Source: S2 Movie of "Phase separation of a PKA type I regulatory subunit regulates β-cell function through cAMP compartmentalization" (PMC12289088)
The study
The authors use MIN6 cells, a mouse pancreatic β-cell line, to study condensates (puncta) of RIα, a cAMP-binding regulatory subunit of protein kinase A, and what they do in the cell. They compare normal RIα with Y122A, a single-residue mutant in a dimerization interface of RIα.

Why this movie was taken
It shows the mutant live, before and after a drug treatment that raises cAMP: forskolin (Fsk, activates adenylyl cyclase) plus IBMX (blocks phosphodiesterases). Cells co-express GFP2-tagged RIα-Y122A and TagBFP2-tagged PKA catalytic subunit Cα; the text indicates that they lack endogenous RIα. One greyscale panel, presumably the GFP2 channel (bright = more RIα-Y122A); the channel is not labelled. The printed clock, read as min:s, runs from -04:40 to 12:40, about 20 s per frame; the label "+Fsk/IBMX" marks treatment. No scale bar is visible in the frames supplied.

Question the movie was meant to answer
Do the number, size or distribution of RIα-Y122A puncta change, or not, when cAMP is raised?

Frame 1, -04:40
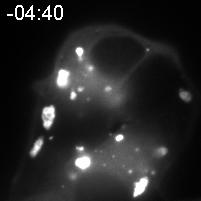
These MIN6 β cells carry the cAMP-responsive switch of PKA: RIα holds the catalytic subunit Cα inactive until cAMP binds RIα and frees Cα to phosphorylate its targets, including proteins that promote insulin secretion. In other work, normal RIα also forms liquid-like condensates that grow when cAMP rises and are proposed to concentrate cAMP and PKA activity locally. Here Y122A RIα replaces the endogenous protein, and Cα is co-expressed. Forskolin will drive cAMP synthesis while IBMX blocks its breakdown, testing whether the mutant's puncta respond.

Before the drugs, at basal cAMP, RIα-Y122A is already divided between a diffuse cytosolic pool and dense bodies, so this mutation does not abolish clustering. The upper cell keeps the protein largely out of its nucleus, the dark oval, and neighbouring cells differ in cytosolic level, probably from uneven expression. The bodies range from tiny specks to large masses. Several are elongated or angular, and one has a mottled interior, unlike simple round droplets; they may be aggregates, fused clusters or material in vesicular compartments such as lysosomes, which a still frame cannot distinguish. The brightest are saturated, so number, shape and the cytosolic pool will be safer readouts than their peak intensity.

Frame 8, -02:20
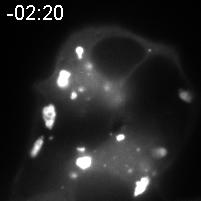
Before the drugs, RIα-Y122A keeps nearly the same division between cytosol and dense bodies, so over these two minutes the cells give a steady baseline. No large body appears, disappears or fuses. The mottled body keeps its internal pattern, and the elongated and angular ones stay unrounded. Fluid droplets this small would usually relax toward spheres within seconds to minutes, so this persistence favours gel-like or solid aggregates, or protein held inside a membrane compartment, although very viscous droplets remain possible.

The smaller puncta are more mobile. One beside the upper cell's nucleus shifts slightly and becomes fainter and more diffuse, and several specks in the lower cell's cytosol dim or drop from view. They have probably moved out of the focal plane, although so small a speck could also dissolve without visibly brightening the much larger cytosolic pool. A later loss or gain of a few specks would therefore be weak evidence for a cAMP response.

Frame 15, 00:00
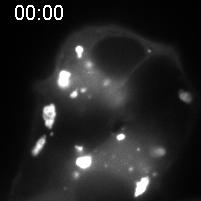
The cells reach time zero with RIα-Y122A still split between the same cytosolic pool and the same dense bodies, so nearly five minutes at basal cAMP bring no net assembly or dissolution of the mutant. The treatment label has not appeared, so nothing here can be credited to cAMP.

What does change is position. The rod-shaped body creeps toward the mottled one while keeping its length and outline, and the speck beside it travels the same way. A punctum below the upper cell's nucleus drifts closer to the nuclear edge. These bodies are probably carried by cytoplasmic or cell movement, or by motors if they sit in vesicles. The small bar next to the lower cell's large mass becomes more triangular, which could be tumbling or a slow change in its shape. It lies close to the mass without visibly merging, consistent with slow-relaxing or membrane-separated material, though proximity in one plane does not prove contact.

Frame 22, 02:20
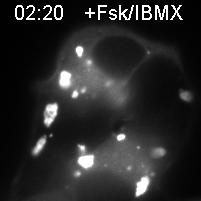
The drugs are now on, but the first two minutes bring no visible reorganisation of RIα-Y122A. In other work on RI subunits, Cα holds back condensate formation and cAMP relieves that block (PMC12369641), so rising cAMP should favour assembly here, though this movie reports neither cAMP nor Cα. In the paper's companion movie, cells with normal RIα fill with new small puncta within about two minutes of the same drugs while their cytosolic pool begins to fall. In the mutant, both cells keep a similar cytosolic level, the nucleus still excludes RIα, and no new population of puncta appears. The few specks that dim do so as they did at baseline.

The large bodies also neither dissolve nor round up. The mottled one gradually tilts while keeping its uneven interior, as a stiff or enclosed object would. The lower cell's mass and its small neighbour shift together, and the faint signal between them strengthens, so they may be tethered or simply carried by the same cytoplasm. A response slower than that of normal RIα remains possible.

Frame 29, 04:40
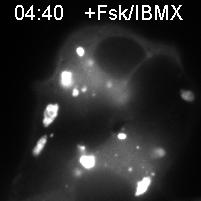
Nearly five minutes into forskolin/IBMX, RIα-Y122A still shows no clear redistribution into new puncta. The cytosolic pool stays similar in both cells and outside the upper cell's nucleus, as it would not if much of the mutant were condensing. A few specks do emerge or sharpen, one beneath the upper cell's paired puncta and others in the lower cell's cytosol. Meanwhile the speck at the far edge of the upper cell's nucleus fades, and the punctum below the lower cell's large mass blurs. Gains alongside losses fit bodies moving through the focal plane better than a cAMP-driven wave of assembly, although a small response among the specks cannot be excluded.

The upper cell's pear-shaped body gradually loses its tail and looks rounder. It may be turning or slowly relaxing, so not every body need be rigid. The mottled, rod-shaped and angular bodies keep their forms, which still favours stiff or enclosed material there.

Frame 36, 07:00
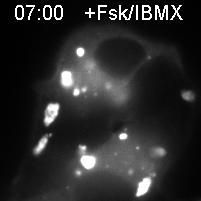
Seven minutes into forskolin/IBMX, RIα-Y122A still keeps its division between cytosol and existing bodies, so even a response slower than the expected cAMP rise is becoming less likely. Most specks argue against assembly or dissolution. The one at the far edge of the upper cell's nucleus partly returns after fading, and the punctum below the lower cell's large mass sharpens again, while another in that cell's cytosol blurs. Such reversals suit bodies moving in and out of focus better than a one-way cAMP effect. The punctum beside the upper cell's nucleus is an exception so far: it spreads into a soft blur and stays that way, which fits leaving the focal plane but could also be partial dispersal.

The rod-shaped body and its speck close most of the gap between them, yet both stay distinct, so this is an approach and not a visible fusion. The upper cell's formerly pear-shaped body is now nearly round, through either turning or slow relaxation. The mottled body keeps its uneven interior as it shifts, again behaving as a stiff or enclosed object.

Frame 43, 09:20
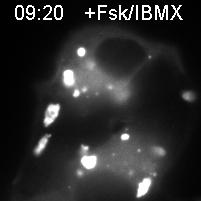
More than nine minutes into forskolin/IBMX, RIα-Y122A forms no new population of discrete puncta. Its cytosolic pool is not depleted either: beside the upper cell's nucleus it is about a fifth brighter than before treatment, the opposite of what widespread condensation would do, perhaps because the cell has thickened there. The main change is local. A hazy patch below that nucleus, which until now had only tracked the surrounding cytosol, brightens by roughly a fifth while that cytosol gains only a few per cent. The mutant may be collecting there, or an out-of-focus body may be nearing the focal plane.

Many bodies in both cells shift slightly in the same direction, while one speck in the lower cell moves the other way, so slow cytoplasmic or cell movement plus local wandering explains the specks better than cAMP-driven assembly. The rod-shaped body and its speck have closed their remaining gap and form a nearly continuous outline. The speck persists as a bent tip instead of being absorbed, so they may be sticking together or merely overlapping in projection; a freely flowing droplet pair would probably have begun to round up. The mottled body's angular outline again fits stiff or membrane-enclosed material.

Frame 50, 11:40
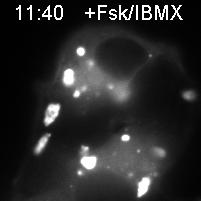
Almost twelve minutes into forskolin/IBMX, RIα-Y122A shows no general assembly or dissolution: both cells keep a similar cytosolic pool and the same set of large bodies. The hazy patch below the upper cell's nucleus is the exception, for it keeps brightening and grows more compact while the cytosol beside it does not. Either the mutant is accumulating at one site or a body is rising into focus.

In the lower cell, the punctum below the large mass sharpens early and stays sharp. In the last frame or two, the smaller of the upper cell's paired puncta, the tiny specks beneath it and a speck near the lower cell's angular body blur, just as a punctum beside the upper nucleus sharpens. Opposite changes this sudden, in two cells, fit a small focal shift passing bodies at different depths.

The rod and its attached speck remain joined for two more minutes with the tip still visible, so they are probably stuck together, without the rounding expected of fluid droplets.

If cAMP rose as expected, the mutant's clusters are largely insensitive to it. The intact dimerization interface may be needed for cAMP-responsive condensation, though evidently not for every kind of clustering; the mutation might instead alter how RIα binds cAMP or releases Cα. This movie contains no cAMP readout, and saturation could hide added protein inside the brightest bodies.

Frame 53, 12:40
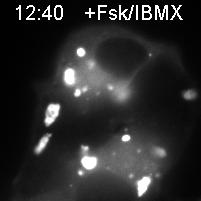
The movie ends with RIα-Y122A still divided between the cytosol and its existing bodies, so more than twelve minutes of forskolin/IBMX produce no general cAMP-driven assembly or dissolution. In the upper cell, the smaller paired punctum that had blurred sharpens again, while a tiny speck nearby becomes distinct within 20 s and then softens. In the lower cell, a central speck dims as the one near the angular body becomes clearer. These quick, opposite changes still suit small bodies at different depths crossing the focal plane.

The patch below the upper cell's nucleus does not reverse in this way. It ends compact and about half again as bright as before treatment, against about a fifth for the cytosol beside it, so a local, late accumulation of the mutant remains possible. Its soft edge equally fits a body that is still partly out of focus.

The mottled body keeps its core, and the rod keeps its bent tip, which again favours stiff or enclosed material. The companion movie of normal RIα under the same drugs shows what is missing here: many new small puncta within two minutes and a cytosol that loses about a fifth of its signal by five minutes. The unseen Cα signal would show whether the mutant's bodies hold or release the catalytic subunit.

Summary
RIα inhibits PKA's catalytic subunit Cα until cAMP binds RIα and releases active Cα. In other work, normal RIα also forms liquid-like condensates that cAMP promotes (PMC7812035). In these MIN6 cells, RIα-Y122A is already divided between a diffuse cytosolic pool and dense bodies at -04:40, and the upper cell's nucleus largely excludes it. This division holds through 00:00, while bodies drift and small puncta change in sharpness. Forskolin/IBMX should then raise cAMP, although cAMP is not measured here. At 04:40, 09:20 and 12:40, the large bodies persist, no widespread new population of puncta appears, and the cytosolic pool is not depleted; beside the upper cell's nucleus it even brightens by about a fifth. Most speck changes fit movement through focus. The upper cell's pear-shaped body loses its tail by 04:40 and is nearly round by 07:00, its largest body creeps inward about twice as far as the cell as a whole shifts, and the rod meets a neighbouring speck by 09:20 without visibly rounding up. From about 07:00 a hazy patch below the upper cell's nucleus brightens and becomes compact. The mutant therefore clusters, but these clusters show no clear collective response to treatment.

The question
The movie answers most of the question. RIα-Y122A puncta show no clear treatment-linked rise in number and no general redistribution: the frames at -04:40 and 00:00 resemble those at 04:40, 09:20 and 12:40 in their large bodies, and the cytosol does not empty. The companion movie of normal RIα gives the contrast: many new puncta within about two minutes of the same drugs, and a cytosolic signal that falls by about a fifth by five minutes. Specks in the mutant come and go before and after treatment, so those changes are weak evidence. Size is less certain, because saturation could hide protein gain and single-plane outlines change with tilt. The late patch in the upper cell leaves a small local response possible. With few cells and no cAMP readout, the movie cannot establish why the general response is absent.

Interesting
1. The mottled, rod-shaped and angular bodies keep non-round forms throughout, two to three times longer than wide, and the mottled body keeps a dark core; normal RIα's large bodies in the companion movie look rounded. RIα-Y122A may form stiff aggregates or fill membrane compartments. I am moderately sure that these are not freely flowing droplets, but unsure of their identity. FRAP (photobleaching recovery), lysosome and autophagy markers, and correlative electron microscopy would test this.

2. The pear-shaped body becomes round, mostly after treatment, whereas the joined rod and speck keep a bent tip. Clusters in one culture may differ in fluidity or age, although turning and overlap could mimic this, and one body cannot show a drug effect. Confidence is low to moderate. Fast z-stacks with FRAP of individual bodies could separate these explanations.

3. The hazy patch below the upper cell's nucleus brightens from about 07:00 and ends about half again as bright as before treatment, more than the cytosol around it. RIα-Y122A could be collecting near the Golgi or centrosome, or an out-of-focus body could be approaching the focal plane. I am confident of the brightening, but not of its cause. Organelle markers, z-stacks and vehicle-treated cells would test whether the accumulation is real and depends on cAMP.

